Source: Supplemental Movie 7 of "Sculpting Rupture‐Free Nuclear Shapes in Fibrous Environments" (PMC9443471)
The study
The authows spin polystyrene fibres of controlled diameter and spacing, coat them with fibronectin, drop cells in suspension onto them, and ask how the fibres affect cell spreading, contractile force and nuclear shape.

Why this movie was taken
Fibres in natural matrix differ in diameter, so the authors built three-fibre sets in which the middle fibre differs from the outer two. Here the outer fibres are 800 nm and the middle one 200 nm. The cells are most likely C2C12 mouse myoblasts (used in the matching figure; the movie does not name them). It is label-free time-lapse light microscopy in greyscale, with no fluorescent marker; no drug treatment is mentioned. Single panel: the thin fibres run horizontally, with the set marked 800, 200 and 800 nm; the thick vertical lines marked 2000 nm are support fibres, nominally about 250 µm apart. Printed clock in h:min, 00:00 to 01:00; the methods give 1 to 3 min between images. Scale bar 50 µm.

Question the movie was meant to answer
How do the shape and position of a cell change over the first hour on fibres of mismatched diameter?

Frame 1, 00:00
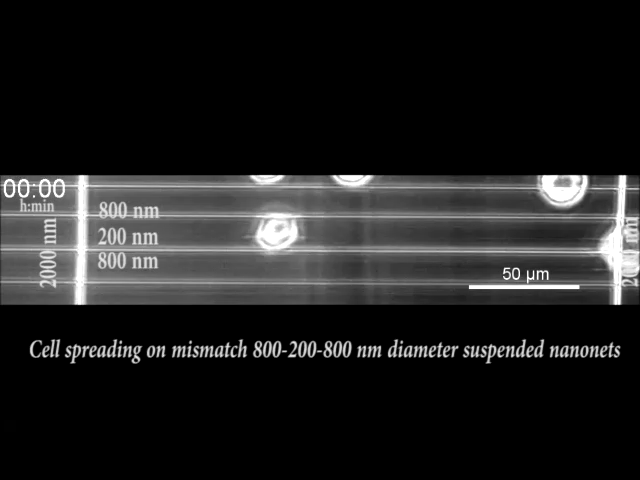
The system is a probably myoblast-type cell meeting fibronectin-coated fibres in suspension, with nothing but fluid between them. In adherent cells generally, integrins bind fibronectin and recruit talin, vinculin and other adaptors into adhesions. Actin polymerisation then pushes protrusions along the fibre, while myosin II pulls back on the adhesions and tensions the cortex. A cell can grip only where there is fibre, so its shape is set by a few lines of adhesion. A 200 nm fibre is more curved, offers less surface and, at equal span, bends far more easily than an 800 nm one. The test is whether a cell held by unequal fibres spreads evenly or shifts toward the thicker ones.

The central cell is at the start of this process: it is still round and strongly refractile, roughly 17 µm across, so cortical tension still dominates over adhesion. It sits over the thin middle fibre and reaches about as far as both thick ones, about 16 µm apart; faint spikes at its flanks may be first protrusions. Neighbours at the upper edge are also round. The cell at the junction with the support fibre is already flared and tapering along the fibres, so it has probably been attached longer. The fibres look straight, with no visible bending by contraction yet.

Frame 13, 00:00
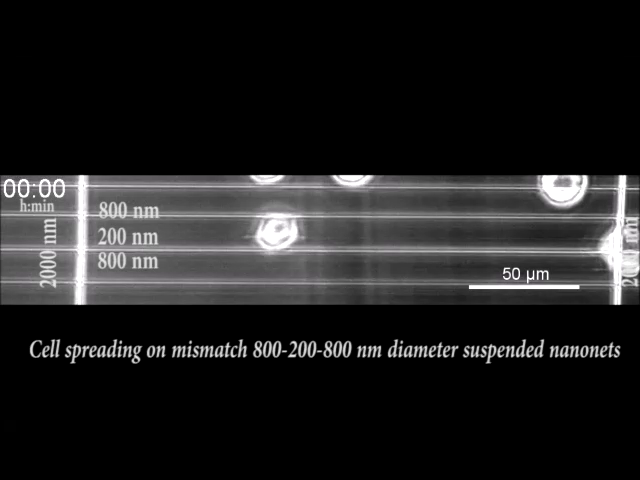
The cell has not visibly changed: the printed clock still reads 00:00, so this is the same time point held on screen and says nothing about how fast the cell attaches. The central cell remains round and refractile between the two thick fibres, and the fibres remain straight.

The held view does show that the faint spikes on both flanks lie between the thick fibres, roughly where the barely visible 200 nm fibre should run. They may be short actin-based protrusions following that fibre, which would mean the cell has already touched it. Light scattered where the round cell body meets the fibre could look the same, so only lengthening in later time points would establish them as protrusions.

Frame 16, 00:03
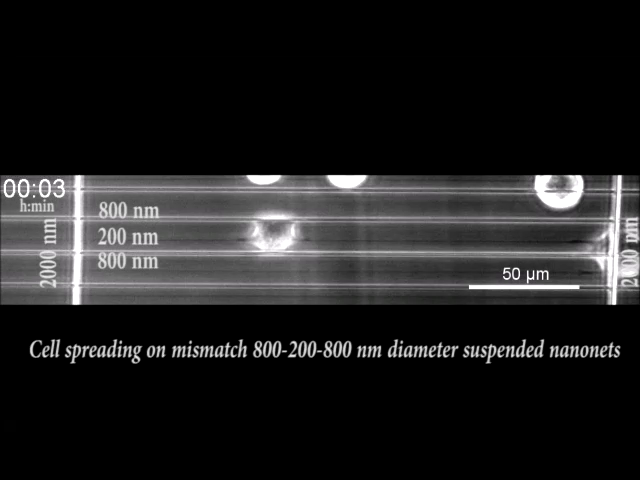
The central cell is probably turning first contact into adhesion on several fibres, because its outline is starting to follow them. Its top now runs flat along the upper 800 nm fibre and its lower edge meets the other thick fibre, so the once round body looks squarer but has barely lengthened along the fibres. Early integrin bonds on both thick fibres, with the cortex yielding locally, would give this shape. The focus also shifted, changing contrast across the field, so the flattening is suggestive rather than proven.

The flank spikes persist in line with the 200 nm fibre, now as faint dark marks. That favours contact with the thin fibre, but they have not clearly lengthened.

The cell at the support fibre now shows concave edges between fibres, as expected where a tensed cortex spans fixed adhesions; its apparent thinning may be defocus. The upper neighbours remain round, and no fibre visibly bends, so no contractile pull is detectable yet.

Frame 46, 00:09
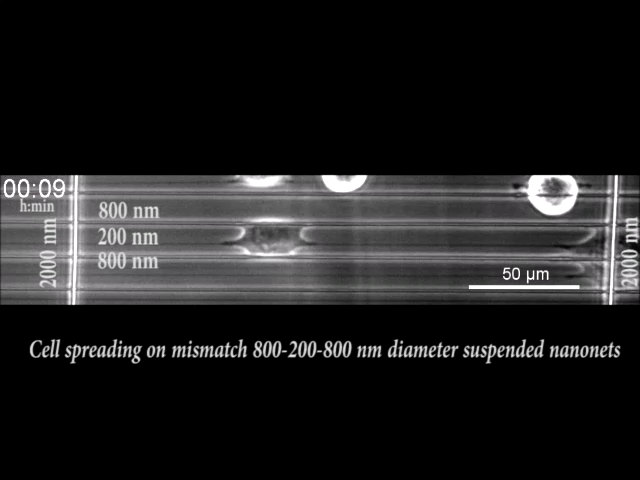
The central cell has passed from attachment to active spreading: its body has lengthened along the fibres from roughly 18 to nearly 30 µm, partly by 00:06 and faster after it. The interior is now grey and textured rather than refractile, as expected if the cell is flattening, though refocusing contributes. Actin-driven protrusion along the adhesion lines, with the cortex yielding, is the likely cause.

Both ends are now scalloped, the free membrane curving inward between the thin fibre and each thick one. Probably, actomyosin tension holds it taut between adhesions. The flank spikes have lengthened, most clearly on one side, which supports real protrusions along the 200 nm fibre. The cell therefore uses all three fibres, with no clear shift toward either thick one. Both 800 nm fibres may already lean toward the cell, by only 0.2–0.3 µm each, a possible first sign of contractile pull.

The support-fibre cell has advanced its curved edges several micrometres, with dark tips ahead of them on the thin fibres, so its change is not only defocus. Two upper neighbours begin spreading too: the one near the support fibre and the one above the central cell now carry dark arms on both flanks, the first from a still round body. The larger rounded cell between them shows none.

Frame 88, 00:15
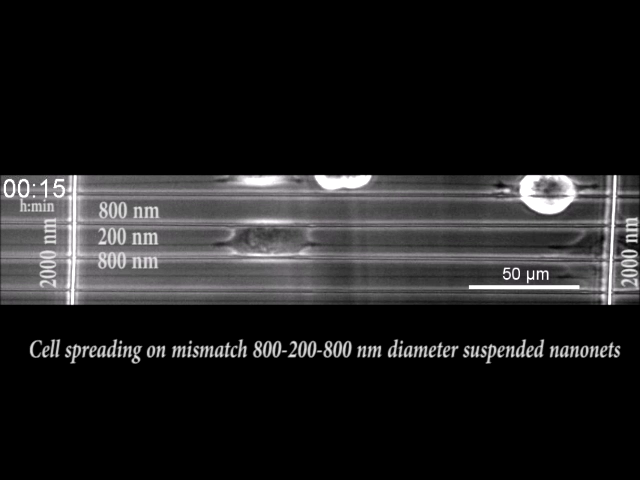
The central cell continues to spread along all three fibres, but more slowly than in its earlier burst: over six minutes its body has gained roughly 7 µm, at both ends. Actin-driven protrusion probably still outpaces cortical tension, with resistance rising as the cell stretches. Its bright rim has dimmed, as expected if it is thinning, though refocusing may contribute. Both ends remain scalloped, with the dark tips on the 200 nm fibre ahead of the membrane beside them.

The cell has also begun to pull on its fibres: both 800 nm fibres now bow toward it, by about 0.3–0.5 µm each, while the unoccupied fibres below stay straight. Actomyosin contraction transmitted through adhesions is the likely cause. The pull is roughly even, and the cell shows no shift toward either thick fibre.

The larger rounded neighbour has probably divided. Its single smooth outline flattened by 00:12 and was notched near its middle by 00:15, leaving two rounded lobes, as expected of cytokinesis; cropping hides the rest, so two touching cells remain possible. The upper neighbour near the support fibre has lengthened arms on both sides while its body stays largely round, with a compact bright spot just behind the dark tip of its free arm. The support-fibre cell has advanced its curved edge by about 4 µm.

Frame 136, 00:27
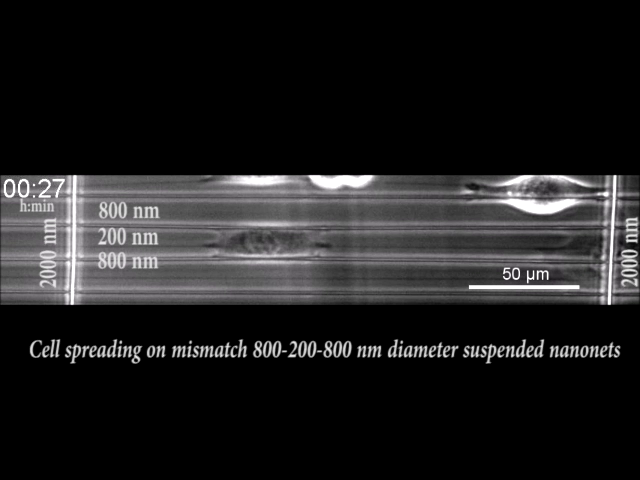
The central cell is still spreading along all three fibres, with no abrupt slowdown, and pulling harder on them. Over 12 minutes its dark tips on the 200 nm fibre have moved apart from roughly 48 to 57 µm, at both ends, and the body has lengthened behind them. Actin-driven protrusion probably still exceeds cortical resistance. Its ends taper more and its curved edges are fainter, consistent with a thinning margin, though focus also varies. Both 800 nm fibres now bow inward by about 0.6–0.75 µm each beside the cell. The near-equal deflection suggests balanced contraction, and diameter mismatch has not visibly biased the cell's position.

The neighbour near the support fibre changes most: its protrusions extend first, one about 13 µm and the other up to the support fibre, and its body elongates into a lens, starting by 00:21 and clear by 00:24. Adhesive arms probably anchor before the rounded cortex yields. The two probable daughter cells stay rounded.

The support-fibre cell's curved edge has advanced steadily, about 6 µm.

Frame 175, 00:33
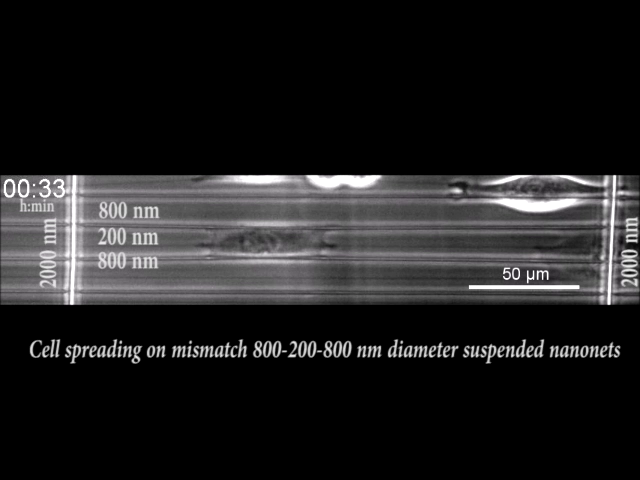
The central cell is still spreading symmetrically along the three fibres, with no plateau. Its dark tips on the 200 nm fibre have moved apart by roughly 5 µm, at both ends. The texture is now concentrated in a rounded central zone, while the ends look smoother and more transparent. Thinning of the peripheral cytoplasm around a thicker, possibly nuclear, region would explain this, though focus also varies. The cell still spans both 800 nm fibres and draws them inward slightly further, to about 0.6–0.9 µm each, so tension is held while the cell lengthens.

The upper neighbour has advanced its free arm about 7 µm, carrying the bright spot along just behind its tip. The spot lies between a thin and a thick fibre, so it may be a local swelling or the curved free edge bridging them. Meanwhile its body becomes longer and shallower, suggesting that cytoplasm is being redistributed along the adhesion line as the rounded cortex yields.

The support-fibre cell keeps its dark tip on the thin fibre ahead of its curved edge, as it has since its first minutes of spreading. Like the central cell, it can therefore extend along 200 nm fibre.

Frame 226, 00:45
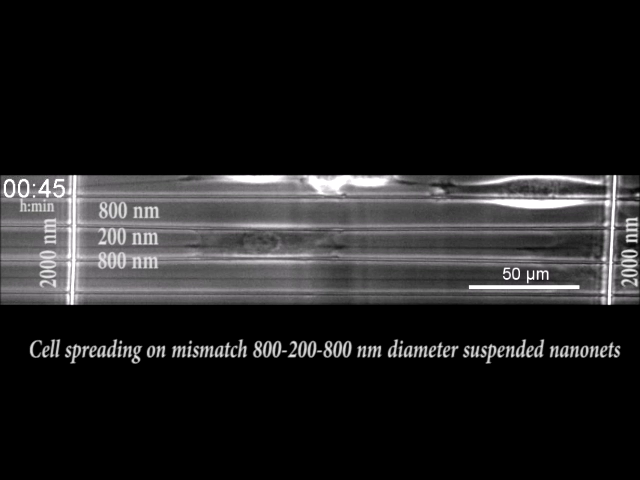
The central cell is still spreading and probably thinning on all three fibres, with no plateau by 45 min. Its ends have advanced along the 200 nm fibre by roughly 4–5 µm each, although the tips are now faint. The cytoplasm nearly matches the background, leaving a granular oval, probably the nucleus, near the middle. Both 800 nm fibres bow inward by about 0.9–1 µm each, so contractile pull is still building and favours neither.

The support-fibre cell extends its thin-fibre tip roughly 8 µm, faster than its curved edge. This suggests that adhesion along the fibre leads and the unsupported membrane follows under tension.

The upper neighbour's free arm advances about 8 µm, most clearly after 00:42, with the bright spot still near its tip as the body flattens further.

The two probable daughter cells now also spread, about half an hour after the furrow. One becomes angular, reaching the fibre below by 00:42–00:45 with an arm alongside. Its sister sends a thin process along the adjacent thin fibre toward the upper neighbour's arm. New adhesion probably lets the cortex yield.

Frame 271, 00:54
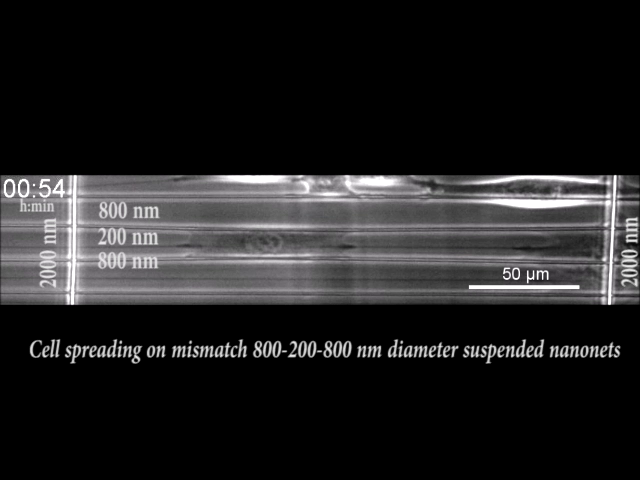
The fastest change is in one of the two probable daughter cells, which passes from rounded to spread. Between 00:45 and 00:48 its leading arm advances about 7 µm along the fibre below and continues after that; by 00:51 the bright angular body has become grey and textured between inward-curved edges. The order again suggests that adhesion comes first, then the cortex yields and tension draws in the free sides. Its sister stays refractile, so the two now spread on separate schedules.

The central cell keeps extending at both ends: its clearer tip moves about 4 µm along the 200 nm fibre, and the membrane beside it follows. Both 800 nm fibres are now drawn in by about 1.1–1.25 µm each, while the unoccupied fibres below stay straight. Its granular oval, probably the nucleus, stays between the thick fibres, so neither is favoured.

The support-fibre cell's tip gains only about 2–3 µm, slower than before. The upper neighbour's arm now lies close to the process from the still rounded sister; contact is possible but unresolved.

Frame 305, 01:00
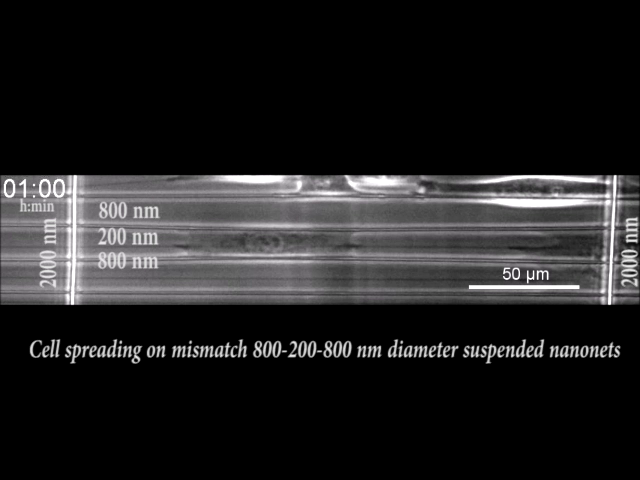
The central cell is now filling in behind its leading tip more than it is reaching outward. Its clearer tip gains about 2 µm along the 200 nm fibre by 00:57 and then nearly pauses, while the curved membrane beside it advances about 4 µm, mostly by 00:57. Cytoplasm and cortex are probably catching up with adhesion already made on the thin fibre; so short a pause does not establish a plateau. The inward bowing of the two 800 nm fibres, about 1.1–1.3 µm each, has not grown since 00:54, so pull and fibre stiffness may be near balance.

After an hour the cell spans roughly 83 µm tip to tip, with its granular oval, probably the nucleus, near the middle. It still bridges both 800 nm fibres and bends them about equally, so the thin fibre guided extension without visibly shifting the cell toward either thick one.

The spread daughter-like cell pushes its outer curved edge about 3 µm further. The other upper neighbour's arm advances 3–4 µm to overlap or abut that pair; contact remains unresolved. The support-fibre cell's thin-fibre tip gains another 2–3 µm.

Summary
Adhesion to a few fibronectin-coated fibres turns a round, tensed cell into one stretched along them. Actin-driven protrusion and integrin adhesion probably do this, but neither is labelled. At 00:00 the central cell is round, about 17–18 µm across, and reaches both 800 nm fibres. By 00:03 its edges begin to follow them. It spreads fastest between 00:06 and 00:09, reaching nearly 30 µm body length with inward-curved ends, as expected of membrane under tension between adhesions. Dark tips then lead along the 200 nm fibre, about 48 µm apart at 00:15, 57 µm at 00:27 and 83 µm at 01:00, while the body thins around a granular oval, probably the nucleus. As it lengthens, the cell pulls both 800 nm fibres inward: each bows by about 0.3–0.5 µm at 00:15, 0.6–0.75 µm at 00:27 and 1.1–1.3 µm from 00:54, while unoccupied fibres stay straight. Nearby cells start at different times: two send out arms by 00:09, one of them elongating from 00:21, whereas a larger round cell furrows between 00:09 and 00:15, probably dividing, and one of its two lobes spreads only at 00:45–00:51.

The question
On 800-200-800 nm fibres, the central cell changes from round to a thin, elongated body about 83 µm long, while its position hardly changes. It lengthens by similar amounts at both ends, and its middle stays near the starting point once field drift is allowed for. Across the fibres, it bridges both 800 nm fibres throughout, bends them about equally and shifts toward neither. Frames 00:00, 00:09, 00:27 and 01:00 show this best. The companion movie of the reverse arrangement, 200-800-200 nm, looks different: the outer thin fibres are pulled in by several micrometres and the cell narrows around the thick middle one. Stiff outer fibres therefore probably keep this cell wide. The answer is clear for this cell but partial for mismatch in general: one cell is followed fully, no equal-diameter control is shown, and adhesion, force and nuclear shape are not measured.

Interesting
1. The central cell's tips lead along the 200 nm fibre, and the support-fibre cell does the same from its first minutes. The lead over the edges on the 800 nm fibres is modest, from about 6 µm at one end to 1–3 µm at the other. High curvature may favour narrow protrusions, as glioblastoma cells spread faster on 135 than on 500 nm fibres (PMC9982589), or tips may simply show better there. Confidence: moderate for the leading, low for the cause. Test: image membrane and paxillin while swapping diameters at fixed spacing.

2. The upper neighbour extends arms before its rounded body yields, and its free arm carries a compact bright spot from about 00:12. Anchorage may precede cortical relaxation. The spot could be the curved edge bridging two fibres or a ruffling tip; myoblast protrusions coil around 200 nm fibres at their tips (PMC10497540). Confidence: moderate for the order, low for the spot. Test: label F-actin and myosin II, and inhibit Arp2/3 or myosin II.

3. Inward fibre bending begins within 9–15 minutes and grows while the cell is still spreading, so protrusion and contraction overlap. Such deflections are used to estimate cell force, and are lost when actin is disrupted (PMC9982589). The levelling after 00:54 is too short to call a plateau. Confidence: high for the bending, moderate that actomyosin causes it, low on force. Test: track fibres at higher magnification for several hours, with and without blebbistatin.

